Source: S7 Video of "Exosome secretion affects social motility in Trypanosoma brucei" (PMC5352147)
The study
The authors study exosomes (small vesicles) released by procyclic-form (insect-stage) T. brucei, and test whether they influence social motility, the group migration of parasites on semi-solid agarose, where a colony sends out radial projections.

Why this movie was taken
It is one of a set in which different materials are placed near the tip of a projection of a wild-type colony and the cells are followed. Here the material is exosomes treated with 0.05% NP40, a detergent used to disrupt them; in the paper's plate assays, NP40-treated exosomes came from SmD1-silenced cells. The printed arrow, "NPE spot", marks where they were placed (NPE presumably means NP40-treated exosomes). Single greyscale panel, no fluorescent marker; wild-type cells on an agarose plate at room temperature. The printed clock runs from 00:00 to 14:15 hrs over about 170 frames, so roughly 5 min per frame. Scale bar 200 µm.

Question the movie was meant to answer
How does the edge of the wild-type colony move over time, relative to the spot of NP40-treated exosomes?

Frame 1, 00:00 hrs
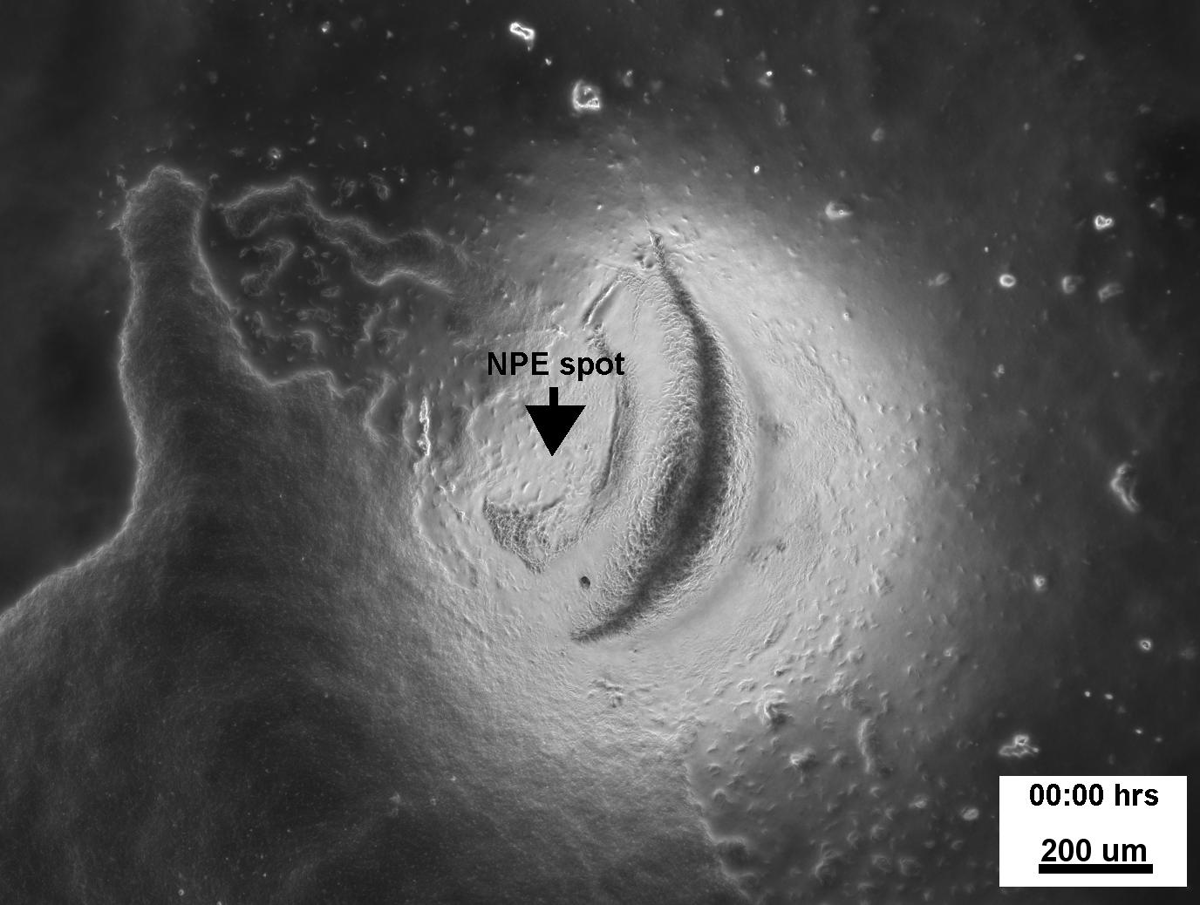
This is a community of procyclic *Trypanosoma brucei*, the tsetse-midgut form. Each cell swims with one flagellum attached along its body. On semi-solid agarose the cells collect in a thin fluid film, and the colony spreads by group migration, sending out radial projections. Work elsewhere links this behaviour to flagellar cAMP signalling and sensing of external cues. The experiment asks whether exosome material still affects the advancing edge after NP40 treatment. Loss of an effect would suggest that intact vesicles matter, although residual detergent could itself harm or deter cells.

At time zero the wild-type colony has already polarised: a broad, dense body carries one finger roughly 130 µm wide, bounded by a sharp rim where the crowded cells and their fluid probably meet bare agarose. The main body already reaches the near side of the NPE spot, while the finger's tip lies several hundred micrometres away and points past it. Between finger and spot, irregular islands and strands suggest groups of cells separated from the main front, perhaps when the drop was applied. The curved ridges around the spot are probably deformed agarose or a drop margin, but the coarse grain on their slopes and in a rough patch inside the spot could be cells already lodged there. The marked point itself looks like smooth, pitted agarose. One frame cannot show movement; this is the baseline.

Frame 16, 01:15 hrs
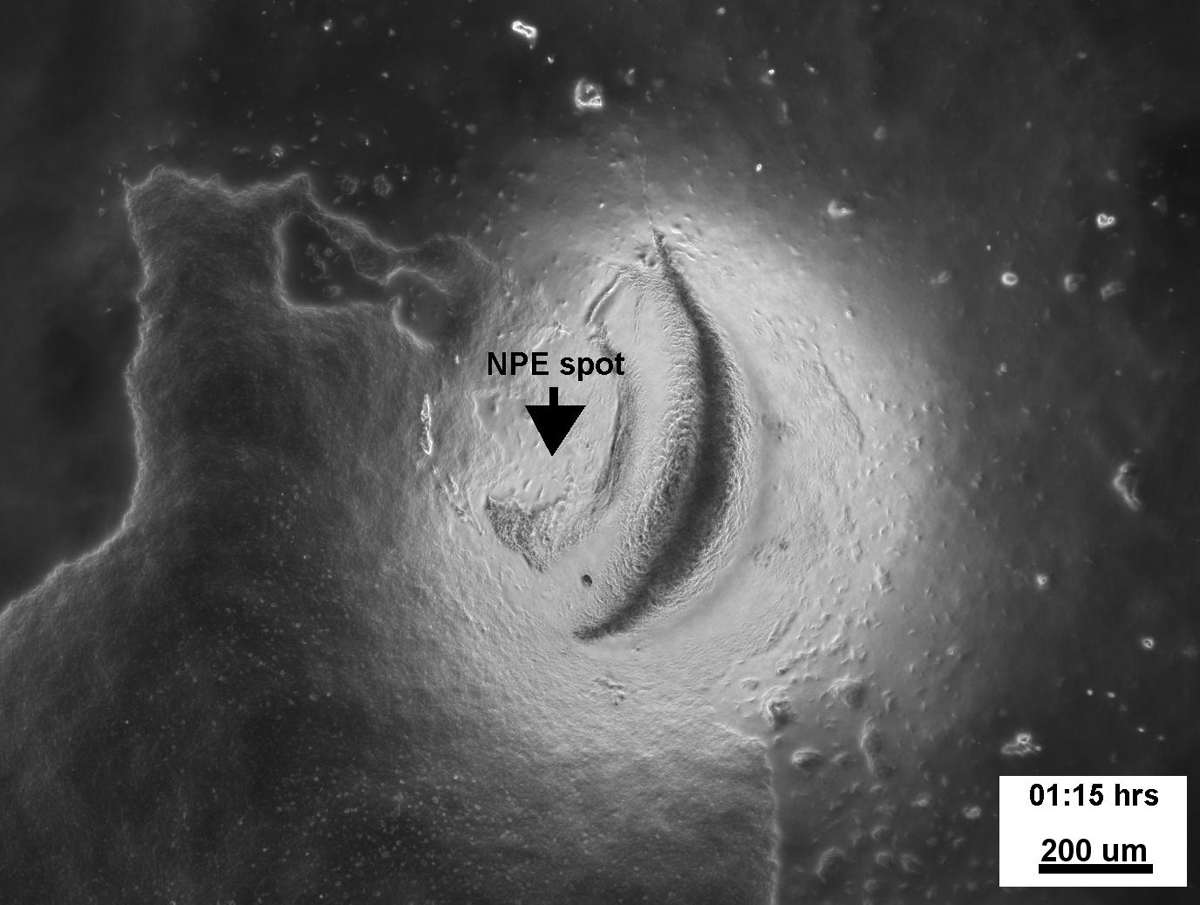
The colony is widening toward the NPE spot instead of lengthening its finger. The finger's spot-facing flank and the notch beside it advance about 140 µm in 75 min, while its tip barely moves and its outer flank near the tip draws in by 10–20 µm. The gain is roughly 2 µm/min, far slower than a trypanosome swims, as expected if crowded cells push a shared fluid film forward. Reported doubling times for procyclic cells are about 9 to 20 h (PMC13489481), so redistribution of existing cells probably contributes more than growth.

The front first absorbs islands near the spot. By about 00:50 the finger joins the strand beside its tip, enclosing a pocket that then shrinks. This merging supports the earlier idea that the strands and islands are cell-bearing film. The thin front also passes the debris at the spot's near margin and enters the spot, and the colony's far edge beyond the spot moves outward. The ridge's coarse grain changes completely from frame to frame, as the colony's texture does while loose debris stays put, so motile cells are probably already lodged there.

Small bright puncta multiply in the colony body after about 00:50; nothing here identifies them.

So far the cells do not avoid the treated material. Attraction is not shown, because agarose wetted by the drop and coalescing films could also favour this side.

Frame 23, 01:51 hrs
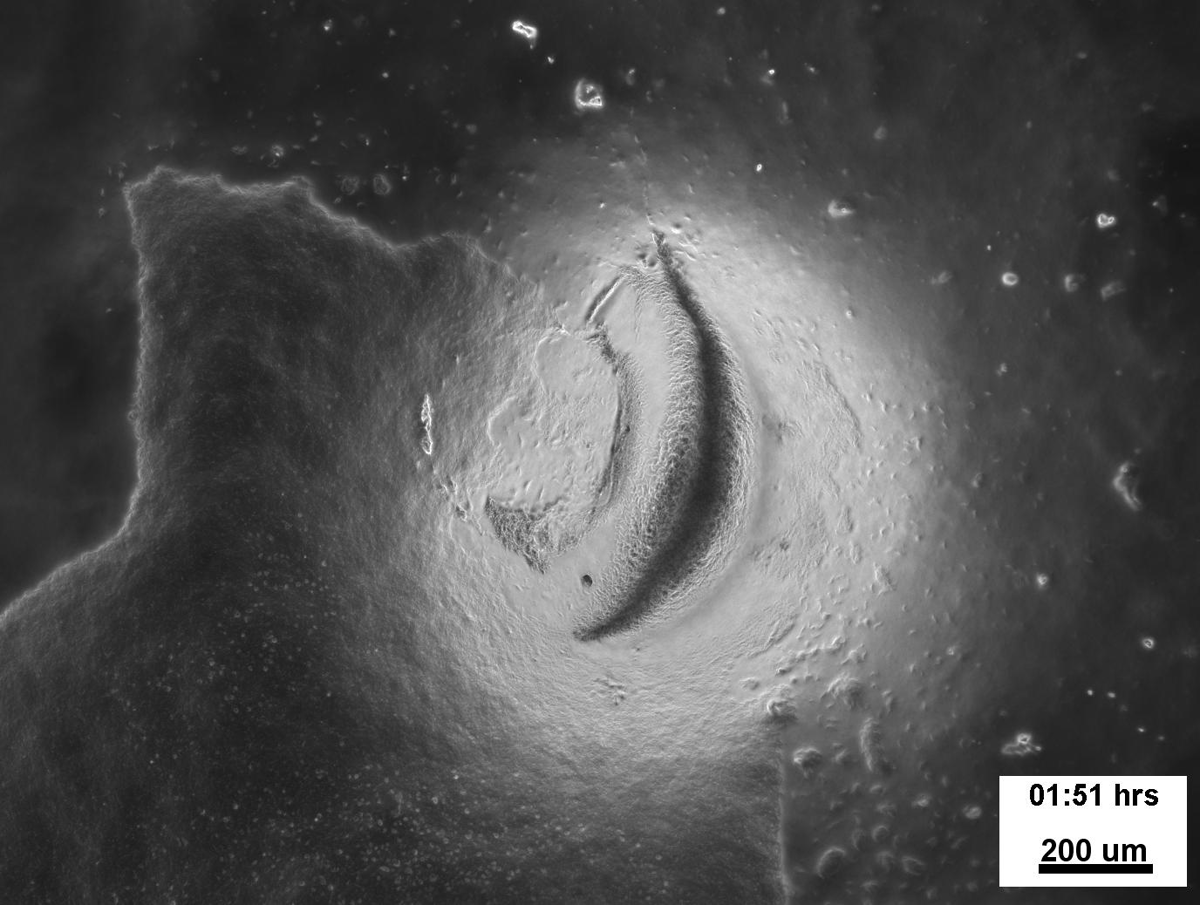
The finger and the neighbouring cell-bearing film have become one continuous sheet, so the colony now meets the near side of the NPE spot across a broad front. The side inlet near the spot fills by about 01:26. The larger pocket changes little until 01:31, then narrows to roughly 100 µm and is gone by 01:46. This late, rapid closure from several sides fits surface tension pulling a hole in a fluid film shut while motile cells fill the space; it need not involve sensing the spot.

The outer flank and tip remain almost still, while the colony's far edge beyond the spot advances about 25 µm, so spreading is still uneven. Inside the spot, the film's edge first sweeps some 60 µm inward by about 01:20, as the inlet behind it closes, then slows. By 01:51 cell-textured film runs between two smooth, pitted patches toward the inner ridge. Cells therefore enter the treated area itself, although the smooth patches, one at the marked point, are still uncovered. Most of this interval's gain is pocket filling, which is weak evidence for attraction.

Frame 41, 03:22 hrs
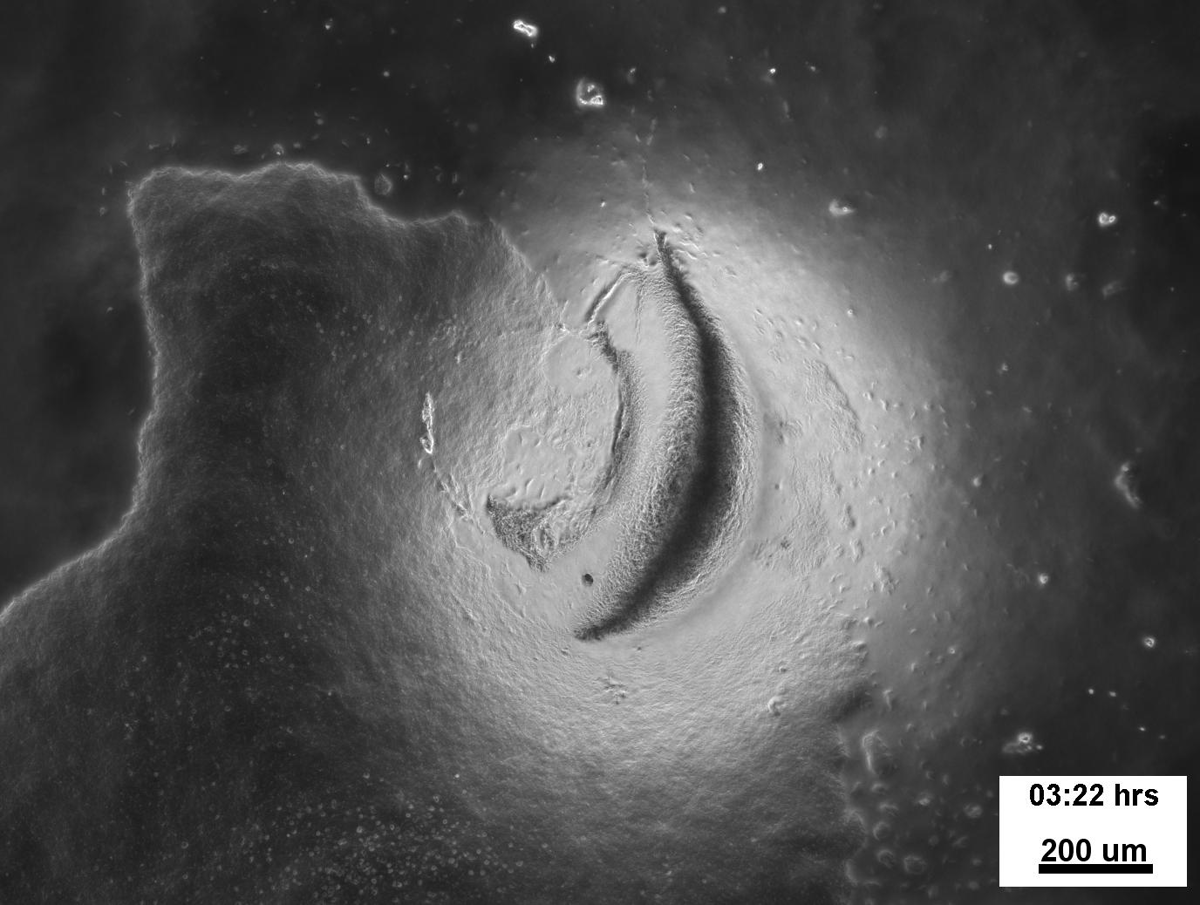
The colony keeps shifting toward and around the NPE spot, and its outer flank keeps drawing in, now nearer its base. That stretch retreats about 25 µm, mostly before 02:36, while the tip's spot-facing shoulder broadens by up to 60 µm, absorbing one small island. Cells or shared fluid are therefore probably being redistributed toward this side, as growth alone would not pull the flank inward.

Inside the spot, the film reaches toward the inner ridge but leaves two smooth patches, one at the marked point, whose pits were visible before the film arrived. They are therefore probably uncovered agarose. The central patch shrinks by about a quarter, so cells gain on it only slowly; dry or raised gel could hold the film back there, and so could residual treated material. Above the inner ridge, the colony's margin stays straight, perhaps held at a drop or agarose edge.

Beyond the spot, the colony's far edge advances about 110 µm, mainly after 02:36 and near 2 µm/min, starting to wrap the spot. The colony as a whole shows no repulsion, but wetted agarose or film capillarity could guide it as well as attraction.

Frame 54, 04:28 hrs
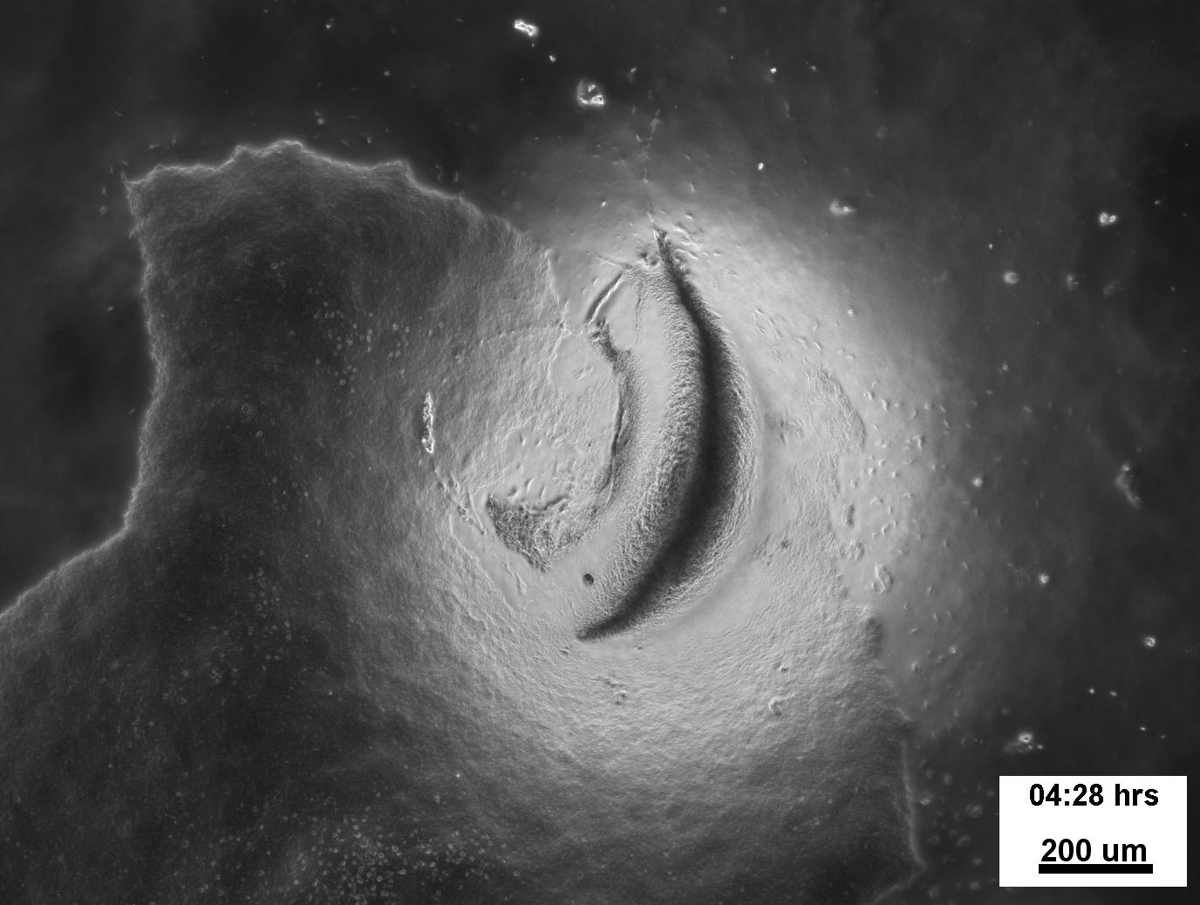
The colony now advances on both sides of the NPE spot, and the finger's tip has resumed moving. The notch between the tip's shoulder and the spot-facing front fills by up to 100 µm, mostly from 03:32 to 03:52, making the front one smooth slope. Fast filling of a concave edge suggests film tension helping the cells rather than sensing. The tip's crest also gains about 40 µm and becomes scalloped, perhaps where small groups of cells push locally against the film's rim.

Beyond the spot, the far edge absorbs nearby islands by about 03:52 and gains roughly 100 µm, then slows after about 04:07. The outer flank stays nearly still, so its earlier retreat did not continue; cells probably arrive from the colony body.

The margin above the inner ridge, earlier straight and apparently held, now bows outward by about 40 µm. Cells still show no avoidance, but the tip's advance away from the spot's direction weakens a simple attraction reading.

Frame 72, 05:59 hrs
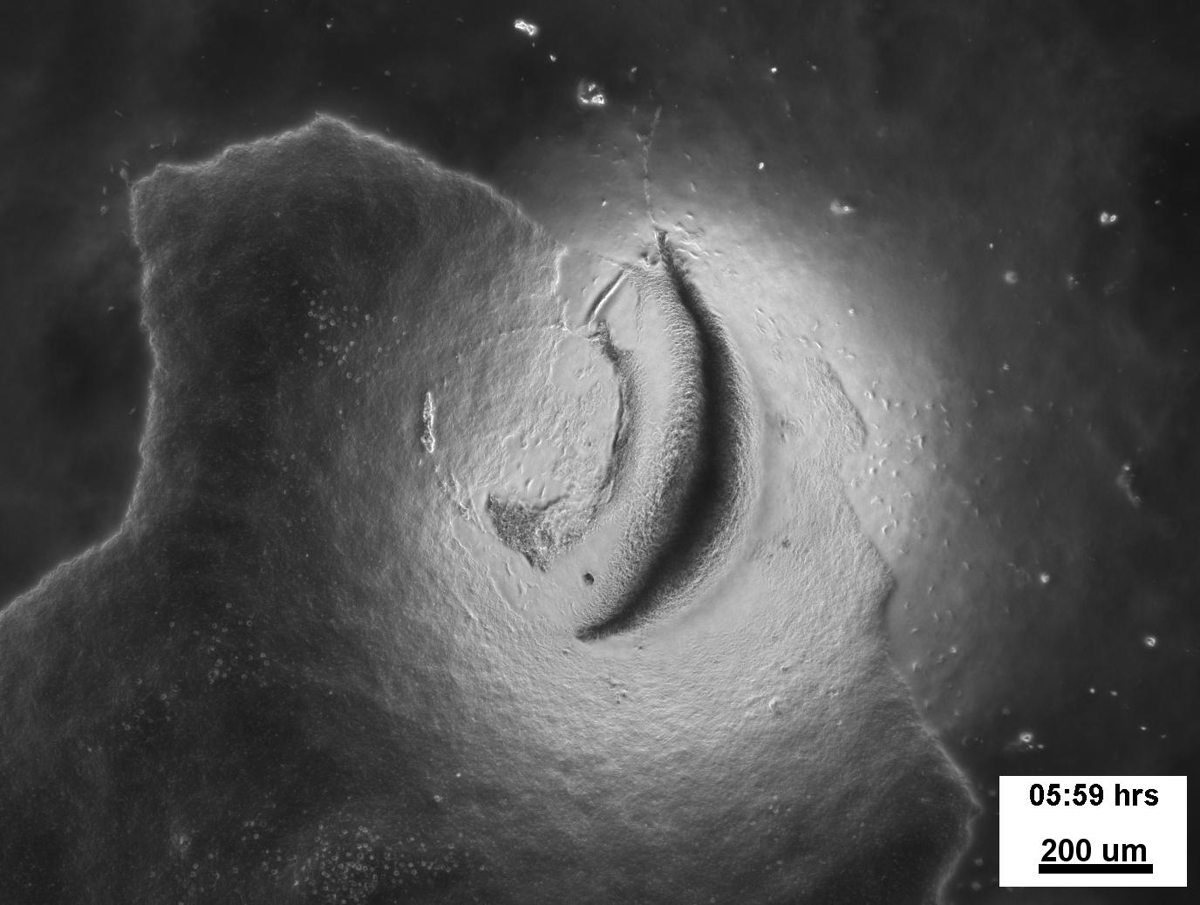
The colony is closing around the NPE spot from its far side while its finger tip keeps advancing slowly. Beyond the spot, the colony's leading corner moves outward steadily, about 100 µm in 90 min, a little over 1 µm/min, so the earlier slowdown there did not last. Islands behind the outer ridge join the front, the last notch filling after about 05:44, and cell-bearing film now lines much of that side. Such joining probably combines cell advance with film coalescence, as in the earlier pocket closures.

At the tip, the scallops smooth into a dome by 04:58, so those local pushes were short-lived and film tension probably evened them out. A new peak then rises roughly 30 µm between 05:44 and 05:59, suggesting another local push, but directed past the spot. The spot-facing shoulder gains about 35 µm, and its corner by the inner ridge shifts outward, about half of that in the last few minutes.

The outer flank and the stretch of margin lying against the inner ridge barely move. The colony still shows no repulsion by the treated material; spreading at both ends, with drop-wetted agarose a possible guide, leaves attraction unproven.

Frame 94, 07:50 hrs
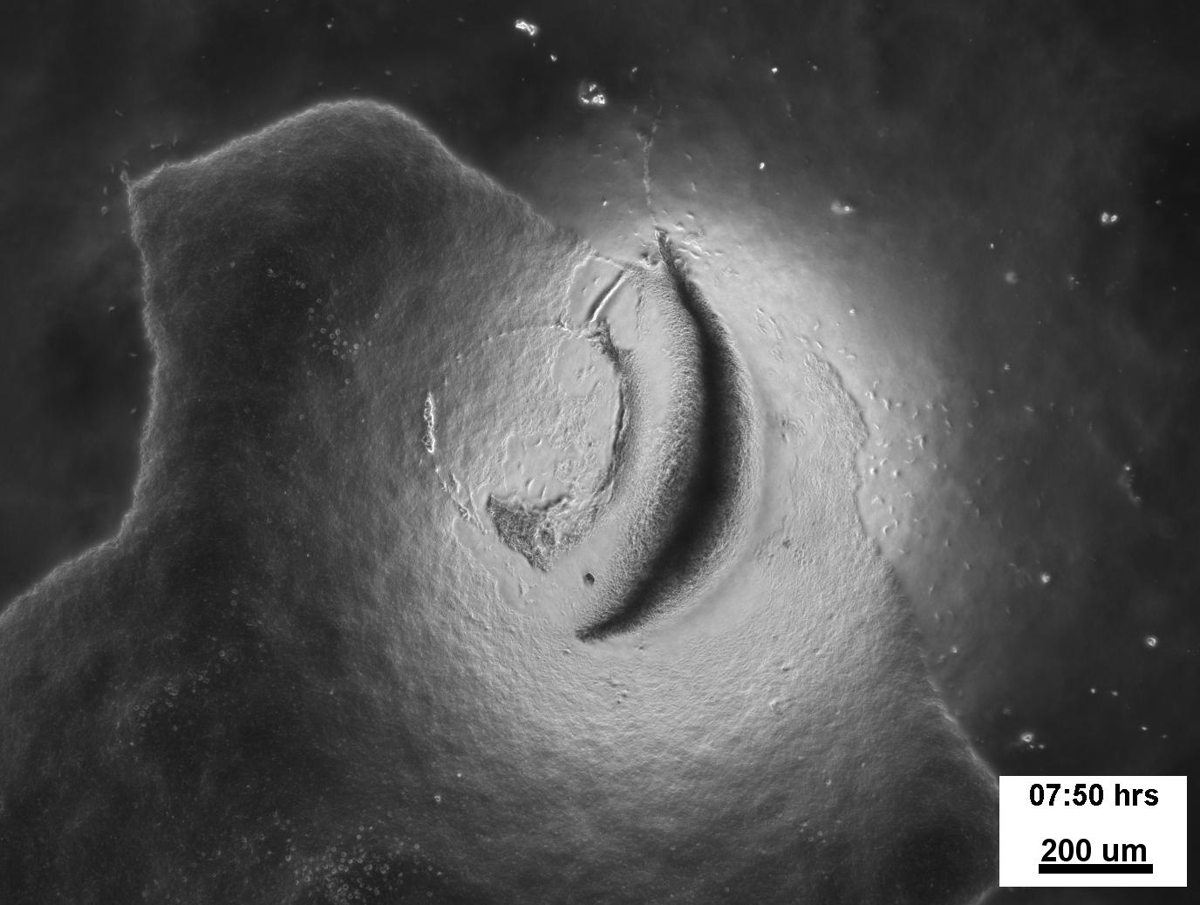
The colony keeps enlarging around the NPE spot, but slowly, and its finger tip now bulges slightly toward the spot's side. The sharp peak seen at 05:59 is gone by 06:19, so that local push was as brief as the earlier scallops, and film tension probably rounded it off. The resulting dome then grows steadily: its spot-facing shoulder gains about 50 µm in 110 min, and its crest shifts sideways by some 70 µm. The tip's outer corner and the outer flank stay nearly fixed, as if the film's rim is pinned there while cells press forward elsewhere.

At the inner ridge, the held margin yields by roughly 20–50 µm, mostly after 07:15, and reaches the ridge's tip-side end. Beyond the spot, the front straightens as its notch fills, advancing about 50 µm.

The crest's shift could reflect weak attraction, but pinning on the other side explains it equally well. Cells still show no repulsion.

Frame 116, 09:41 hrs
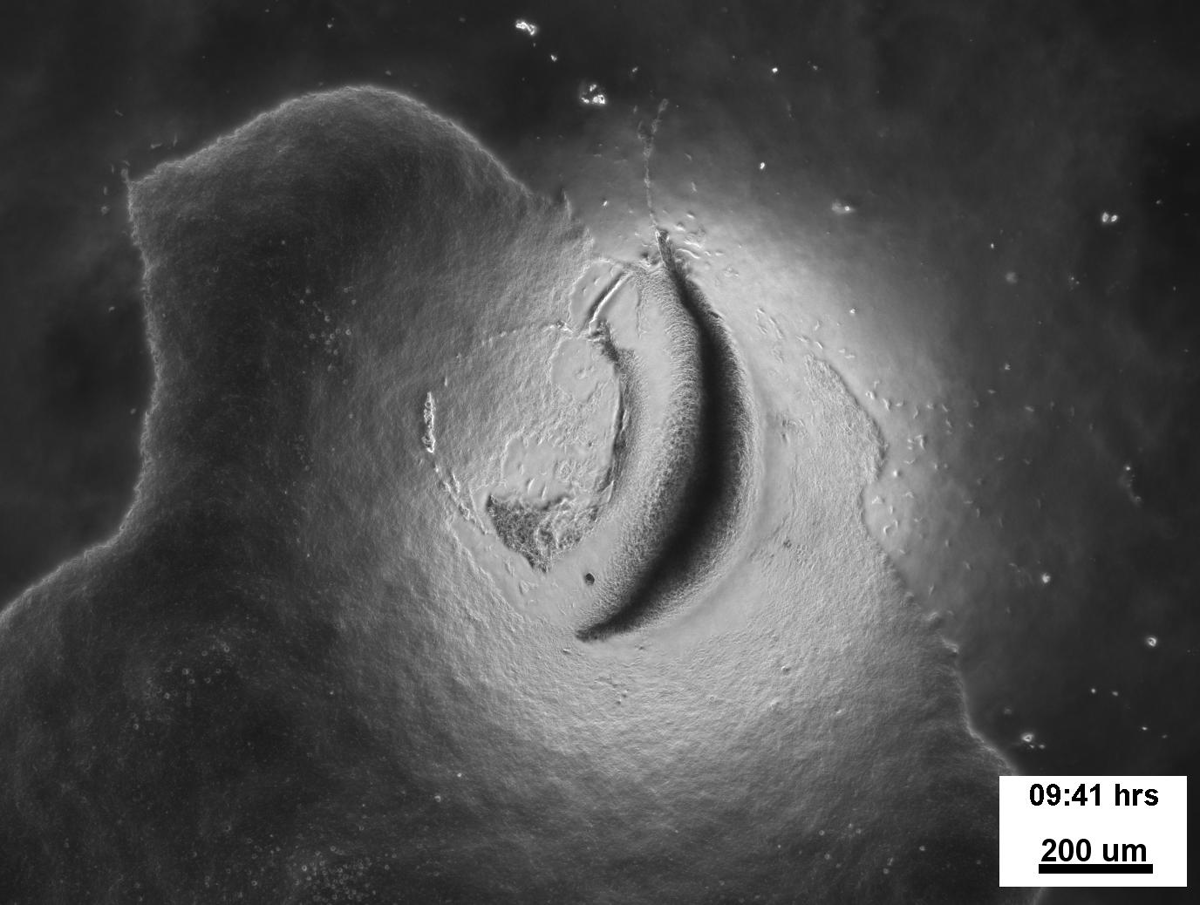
The colony goes on spreading slowly on both sides of the NPE spot, most clearly along the finger's spot-facing shoulder. The shoulder swells outward by about 45 µm and the crest rises about 25 µm in 110 min, both well under 1 µm/min, while the outer corner and flank stay fixed. This strengthens the idea of a pinned rim: crowded cells and fluid probably yield where the film edge can move.

After about 09:06 the margin at the inner ridge's tip-side end gains small spiky lobes. Beyond the spot, the far edge creeps outward and stays nearly straight until one stretch steps out by about 40 µm at 09:16–09:26, when its rim meets a small debris particle and clings to it. Wetting of the particle probably drew the film forward there, which needs no chemical cue.

Inside the spot, the two smooth patches keep their size: cells neither cover the marked point nor withdraw from the film around it. The colony still hugs and partly fills the spot, so this is at most a local barrier. Attraction remains unproven.

